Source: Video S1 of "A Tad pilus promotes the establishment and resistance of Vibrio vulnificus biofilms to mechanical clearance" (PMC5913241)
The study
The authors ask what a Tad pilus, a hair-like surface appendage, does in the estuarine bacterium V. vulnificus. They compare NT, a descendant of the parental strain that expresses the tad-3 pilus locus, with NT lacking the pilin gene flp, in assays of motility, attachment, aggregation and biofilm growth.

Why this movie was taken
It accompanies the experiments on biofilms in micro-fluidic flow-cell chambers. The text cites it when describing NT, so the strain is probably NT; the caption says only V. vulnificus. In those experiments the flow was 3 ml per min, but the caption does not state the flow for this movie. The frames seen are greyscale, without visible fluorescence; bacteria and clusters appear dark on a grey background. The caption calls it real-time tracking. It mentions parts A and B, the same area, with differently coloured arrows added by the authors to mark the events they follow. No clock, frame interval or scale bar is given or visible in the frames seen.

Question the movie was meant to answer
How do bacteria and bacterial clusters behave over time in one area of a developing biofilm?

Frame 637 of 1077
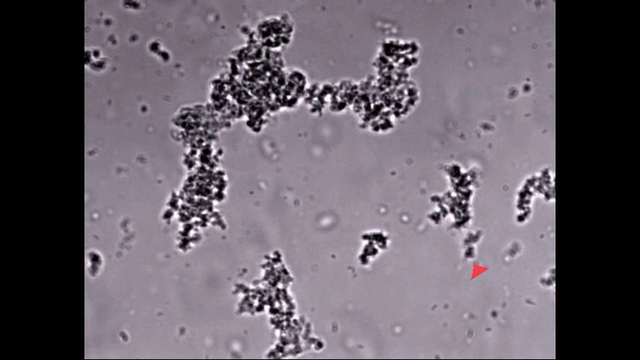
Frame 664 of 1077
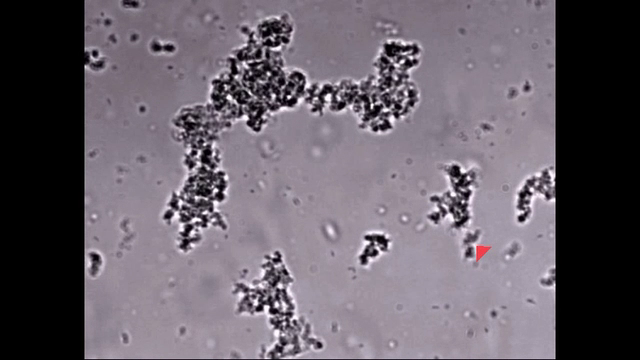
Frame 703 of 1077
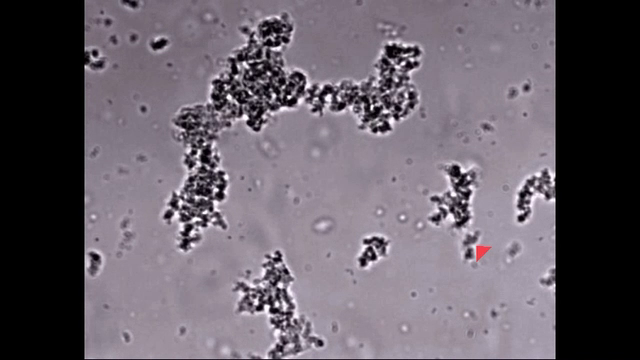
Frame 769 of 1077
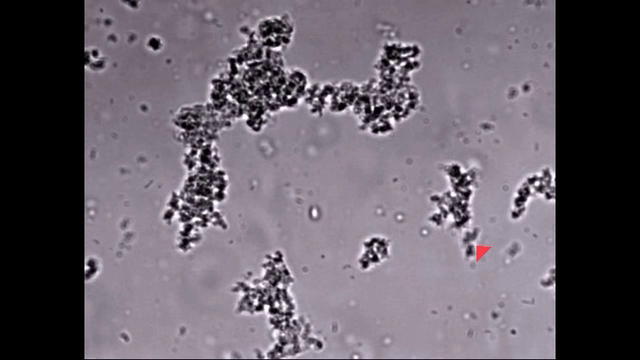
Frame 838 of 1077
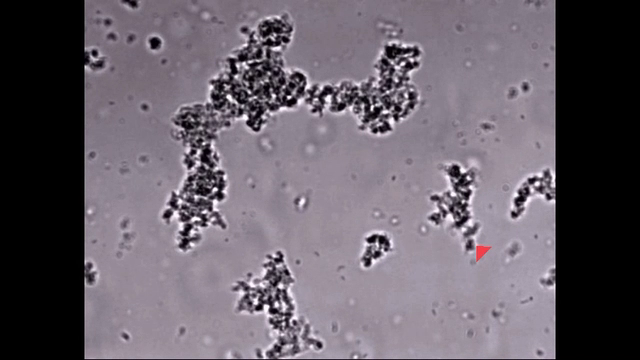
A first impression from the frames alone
Several loosely held bodies change behaviour in the same short window. Seen: within this window the first clump's seam pales and recovers, the second clump slips back slightly and then advances, the arched cluster's free end swings back toward the branched cluster, the two-lobed clump turns to a compact profile, and the suspended body turns and reverses its drift. The large aggregates stay nearly fixed. Inference: a brief shared disturbance, such as a weak flow or pressure change, may move everything that is loosely held. If so, the second clump's final approach may not be driven by its own cells. Unrelated coincidence is also plausible.

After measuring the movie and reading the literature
No shared jolt of clumps could be shown
Four of five reported clump movements are real and partly overlap in time, but across 16 tracked bodies they are no more coincident than independent wandering would give, although a weak shared sideways drift cannot be ruled out.

The first reader saw five loosely held bacterial bodies change behaviour between frames 676 and 798 and suggested a brief shared disturbance. There are no pump records, clock or second movie, so the cause cannot be tested directly. I tracked bodies and free particles and asked whether the timing and direction exceed chance.

Four of the five movements are there. The second clump slips back 2.4 px and then advances about 9; the arched cluster's tip swings about 8 px left; the two-lobed clump becomes compact; the oval reverses, as it also does repeatedly before and after. The seam of the first clump shows no pulse. An unlisted free cluster moves 6 px and returns. I found no splice, focus jump or stage jerk.

Synchrony does not survive a fair test. Five selected bodies are busiest together at 677-797 (p = 0.038), but they were selected for moving then. Letting shuffled tracks also choose their best five of 16 gives p = 0.52, with the real best window centred elsewhere, on frame 848. Ten larger bodies give p = 0.195, and the other 11 bodies are quieter than average in the window. The best-five test finds a 2 px push common to all 16 in 51 of 60 trials, but a 4 px push confined to five bodies in only 31 of 60. It is therefore strong against a field-wide jolt and weaker against a local one.

Direction gives mixed evidence. At 691-737 all five selected bodies, and 13 of 16 overall, move left. Particles near the cluster lean the same way (z = -2.1). Against the whole movie this is not unusual (p = 0.33 and 0.58), yet a weak leftward drift remains possible. It would not explain the main events: particles around the cluster do not share its 6.6 px vertical move, and those around the second clump move 1.35 px while it advances 9. Flow near the arch is untested for lack of particles.

Best reading, at about 77%: independent, intermittent motion of weakly held bodies, overlapping by chance. Drive by attached or nearby swimmers is an inference; Caulobacter rosettes show that such propulsion exists (PMC7568532). The source passages and figures opened say nothing on synchrony. They cite the movie for aggregates carried by flow; here some suspended bodies creep left, but with unequal speeds and vertical directions. Nothing new is claimed.

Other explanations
(1) Brief weak shared drift or flow: about 13%. For: 5 of 5 bodies and 13 of 16 move left at 691-737; particles near the cluster z -2.1 in x, lower-right particles about -1.7 SD; dark dot moves +6.3 px in y at 641-721, like the cluster, at its 95th percentile. Against: movie-wide p = 0.33 and 0.58; particles around the cluster as a group do not share its +6.6 px in y; the second clump itself moves only -0.5 px in x and its neighbours -0.1 px at 691-721. So its final 9 px advance in y is not explained by this drift. Only 0.9 mobile particles per step lie near the arch, so flow there is effectively untested.
(2) Local coupling of cluster and second clump, about 95 px apart: about 6%. For: y-velocity r = 0.43, p = 0.034 before correction. Against: r = -0.05 outside the window; third of 240 correlations.
(3) Stage, focus, splice or arrow artefact: about 4%. Against: checks. The 1-3 grey-level background rise at 660-720 is unexplained.
(4) Steady flow carrying the clumps: not a single uniform flow. Some suspended bodies do creep left over the whole movie: dots -15 and -28 px, dark dot -15, oval -69 in x; but dark dot +27 and oval -88 in y. Pooled mobile particles drift about -0.6, -0.4 px per 60 frames.

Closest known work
Nearest opened besides the source: PMC7568532 (passages), Caulobacter rosettes driven by as few as one motile cell, rolling near a surface with sharp turns. Same: small bacterial aggregates translating and turning. Differs: species, rosette geometry, 3D tracking; propulsion by member cells is not shown here.
PMC5913241 (source, opened): same movie, aggregate joining; no synchrony analysis.
Not opened, abstract openings only: PMC7616083 (choanoflagellate colonies as random walkers), PMC11116446 (simulated colloid among swimmers), PMC4538384 (flocs sheared into streamers).
Nothing is left as new: a coincidence that fails its test.

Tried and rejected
Stage drift; splices; focus, brightness, seam pulse; arrow moves. All-detection drift and medians diluted by stuck particles, replaced by mobile-only tracks. Background frame difference in the window is at its 91st percentile and particle speed at its 79th: mildly against my reading, not extreme. Two-lobed template failed during its turn (NCC 0.62), so segmentation was used. Particles near the two-lobed clump (2.8 per step) too few: their x drift of -4 to -6 px is within about 1.3 SD. The common-push test missed 1 px (p = 0.54) and found 2 px (p = 0.011) and 4 px (p < 0.001). My first wording, that bodies move in different directions, was too broad: it holds in y but not in x at 691-737.

